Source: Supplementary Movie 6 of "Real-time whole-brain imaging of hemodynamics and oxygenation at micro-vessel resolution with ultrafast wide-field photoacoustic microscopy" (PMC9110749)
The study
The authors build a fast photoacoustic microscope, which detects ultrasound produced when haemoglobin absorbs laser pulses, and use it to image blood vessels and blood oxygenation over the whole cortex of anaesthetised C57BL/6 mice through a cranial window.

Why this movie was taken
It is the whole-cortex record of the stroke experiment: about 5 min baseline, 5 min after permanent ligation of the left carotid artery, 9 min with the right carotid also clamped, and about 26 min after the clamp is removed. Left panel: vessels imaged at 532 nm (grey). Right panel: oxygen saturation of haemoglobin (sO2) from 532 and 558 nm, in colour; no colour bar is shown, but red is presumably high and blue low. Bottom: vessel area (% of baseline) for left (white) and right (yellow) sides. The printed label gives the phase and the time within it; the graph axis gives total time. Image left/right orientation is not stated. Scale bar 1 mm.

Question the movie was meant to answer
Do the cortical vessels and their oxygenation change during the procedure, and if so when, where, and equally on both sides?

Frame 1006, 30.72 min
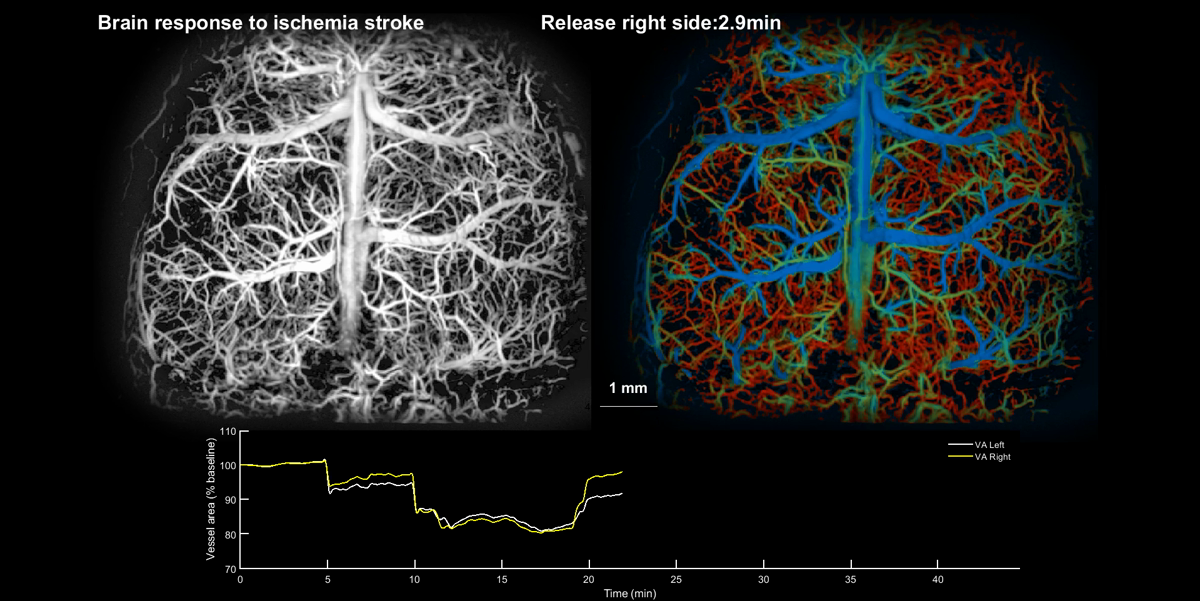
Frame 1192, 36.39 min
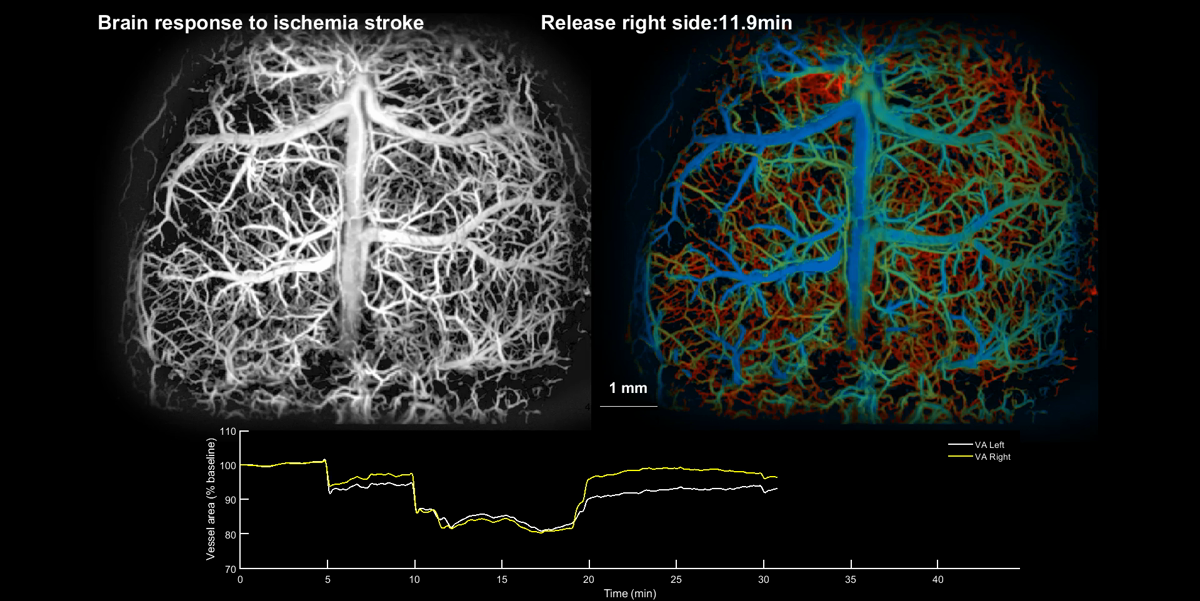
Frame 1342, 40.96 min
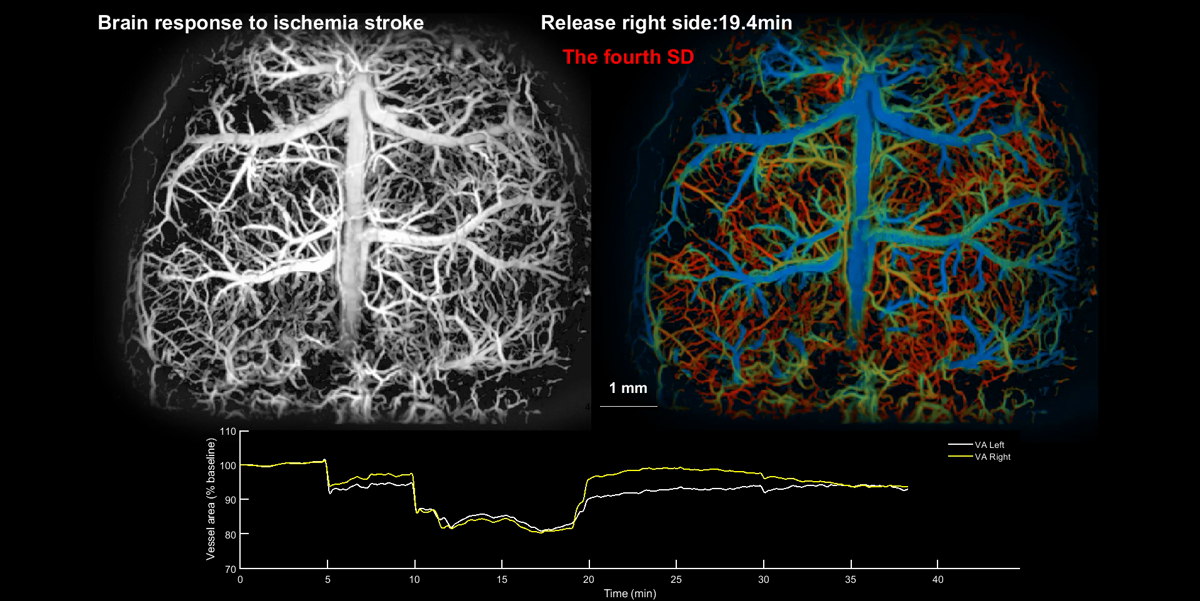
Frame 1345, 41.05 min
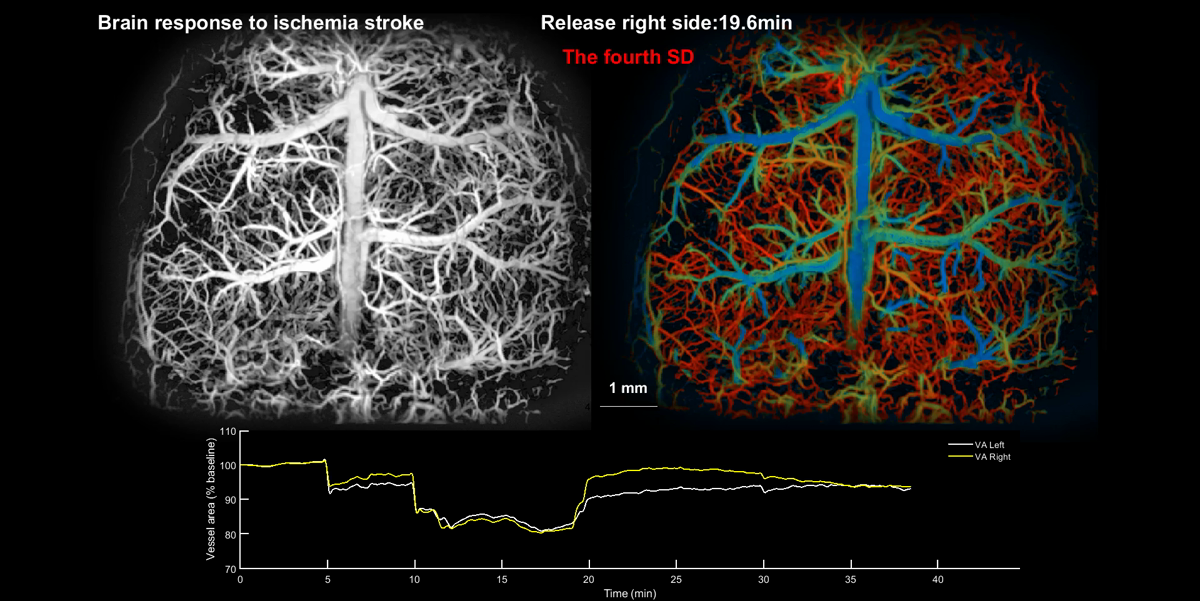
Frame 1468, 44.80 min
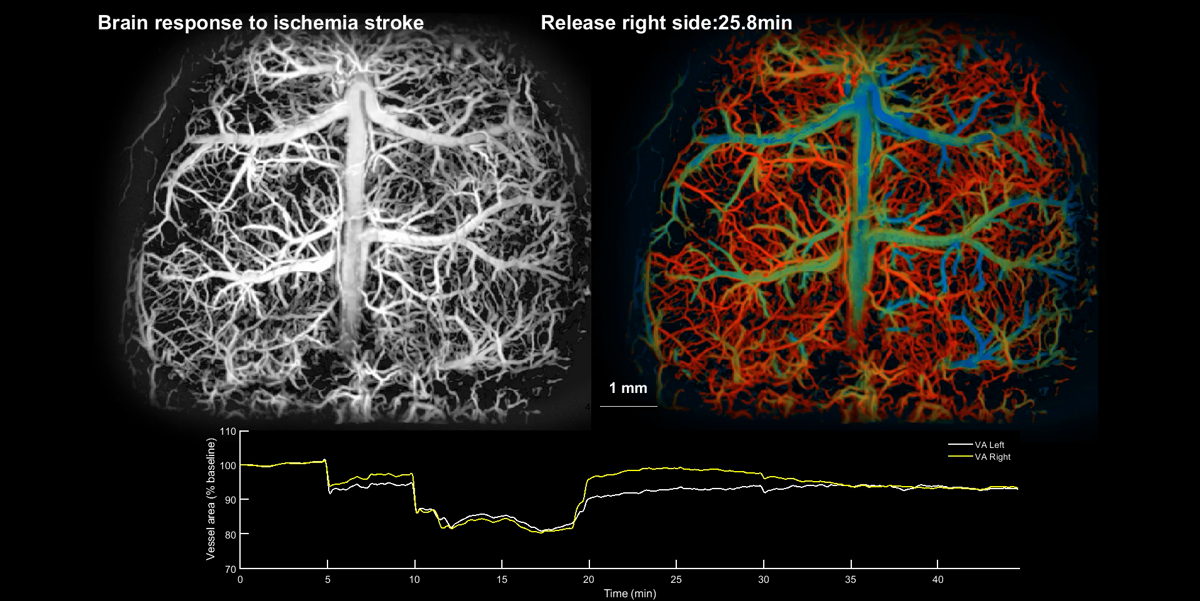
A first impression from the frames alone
The better-reperfused hemisphere declines late, without a visible front or new occlusion. Seen: right vessel area peaks near 99%, then falls slowly to 93-94% and meets the left trace near 35 min on the graph. Its large veins and the sinus desaturate while likely arterial branches hold or rise. All visible narrowing fronts run in the other hemisphere. Inference: delayed post-ischaemic hypoperfusion is the leading reading. Others are steal by the recovering side, a re-narrowed or clotting right carotid at the clamp site, or remote constriction. Low venous with preserved arterial sO2 argues against simple hypoxaemia.

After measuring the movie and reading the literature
Unreported spreading vessel fading on the reperfused side
In one mouse, about ten minutes after blood flow was restored, small surface vessels in the seemingly recovering half of the brain faded one after another over about five minutes in a spreading pattern, and 43 of the 44 most affected segments had not half-recovered when the recording ended.

Limits first: this is one event in one mouse, without electrical, flow or pressure records, and a width measurement did not show narrowing. The Fig. S9 picture could not be opened, and no outside paper was read in full.

After nine minutes with both carotids blocked, the right clamp was removed and the right half of the cortex refilled almost to baseline. The first reader saw it later lose ground and thought no front was involved. The loss is real: the plotted right vessel area falls from 99.2% at 24-25 min to 93.9% at 35 min and stays there, and my own measure falls at every cut-off. The right frontal vein sits at the blue limit from about 34 to 42 min. Likely arteries end as red as before, but on the right they dip further than on the left at 39 min.

The front, however, exists. Small right vessels fade in sequence: posteromedial cortex near 29.2 min, frontal near 31, the lateral belt at 32, posterolateral at 33 to 34, and the mid-medial patch last. Of 143 grid points, 91 step down abruptly, with neighbours well matched in time, and none of 143 in the following ten minutes; an earlier window gave 26 weakly ordered steps. Of 44 segments chosen for strong loss, 43 are not half-recovered at the end; on the unselected stepped grid 11% of points are. The close-up of the same recording shows small vessels vanishing beside a vein that stays.

The labelled left waves are a built-in control. In rear cortex waves 2 to 4 run at about 2.6 mm/min, matching the paper's 2.56, and vessels reopen within a minute. The right event looks three to four times slower, by a different timing method, and mostly does not reopen.

The best reading, about even odds, is small-vessel constriction or emptying behind an unlabelled spreading depolarisation, followed by lasting low flow. Its slowness and persistence count against an ordinary one. A failing right carotid is the chief rival; diffuse hypoperfusion, microvascular clotting and local defocus remain possible. The bluest vessels lose signal too, so the loss is not confined to arterioles, and two foci or a hidden path could distort the speed.

The paper counts five waves, all on the left, and its Fig. 5 analyses the left. The right decline is plotted without comment in what I could read. Lasting constriction after ischaemia or depolarisation appears in titles and openings, so I score this as a new case of a known kind. The other two animals (N=3 in the S9 caption), mapped the same way with electrical recording, would decide it.

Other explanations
1. Border-zone collapse from a re-narrowed or clotting right carotid, about 20%. For: one lasting event, high venous extraction, posteromedial start. Against: sharp local steps, wave-like sequence, some oxygenation recovery at 42-44 min. Not testable without flow or pressure.
2. Delayed post-ischaemic hypoperfusion without a wave (first reader's lead), about 10%. For: timing, preserved arterial colour at the end. Against: local steps and order. Low flow that follows the wave is compatible with the main reading.
3. Spreading microvascular clotting or swelling/no-reflow, about 10%. For: no reopening. Against: contiguous spread; absorption images cannot exclude it.
4. Defocus, local surface swelling, coupling or upsampling artefact, about 7%. For: remaining right vessels measure wider and dimmer (FWHM +9% vs +4-5% left; peak -3 to -4.5%), perhaps because deeper vessels show through. Against: drift about 0.1 px, right sharpness rises slightly rather than falls, vessels vanish beside unchanged neighbours, veins change 0-4%, spread is multi-directional.
5. Steal by the recovering left or systemic hypoxaemia, about 3%. Against: no matching rise in left area and the right change is spatially ordered.

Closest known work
The only paper opened is the source, PMC9110749: five left, reversible waves near 2.56 mm/min. Left as new against it: one unlabelled, slower-looking, lasting spread on the right. No outside paper was opened, so novelty against the literature is untested beyond titles and abstract openings.
Not opened: PMC9259535 (SD and blood flow in rat bilateral carotid occlusion; its title describes transient hypoperfusion); PMC5341179 (persistent pial constriction after global ischaemia-reperfusion in rabbits; no spreading front in the opening); PMC3885400 (rat shock wave: SD, vasoconstriction, long hypoxaemia-oligaemia; closest sequence, different trigger); PMC8037646 (mouse arteriole diameter and SD).
From memory, untested: mouse SD often causes strong constriction and long oligaemia, at about 2-5 mm/min.

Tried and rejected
Hemisphere-mean traces hide the front. sO2 could not be calibrated. FWHM over skeleton points came out wider, not narrower, so I claim signal loss, not measured constriction. The early right window (26 of 143 steps) shows that step counts alone are not specific. The first hypoxia null ran out of memory and was rerun. The anterior right speed and three left fits (including R2 0.07 and a degenerate one) were unusable. The 35 min crossing is cut-off dependent. Seven searches found no lasting spreading closure on a reperfused side, by titles and openings only. The Fig. S9 picture could not be opened.

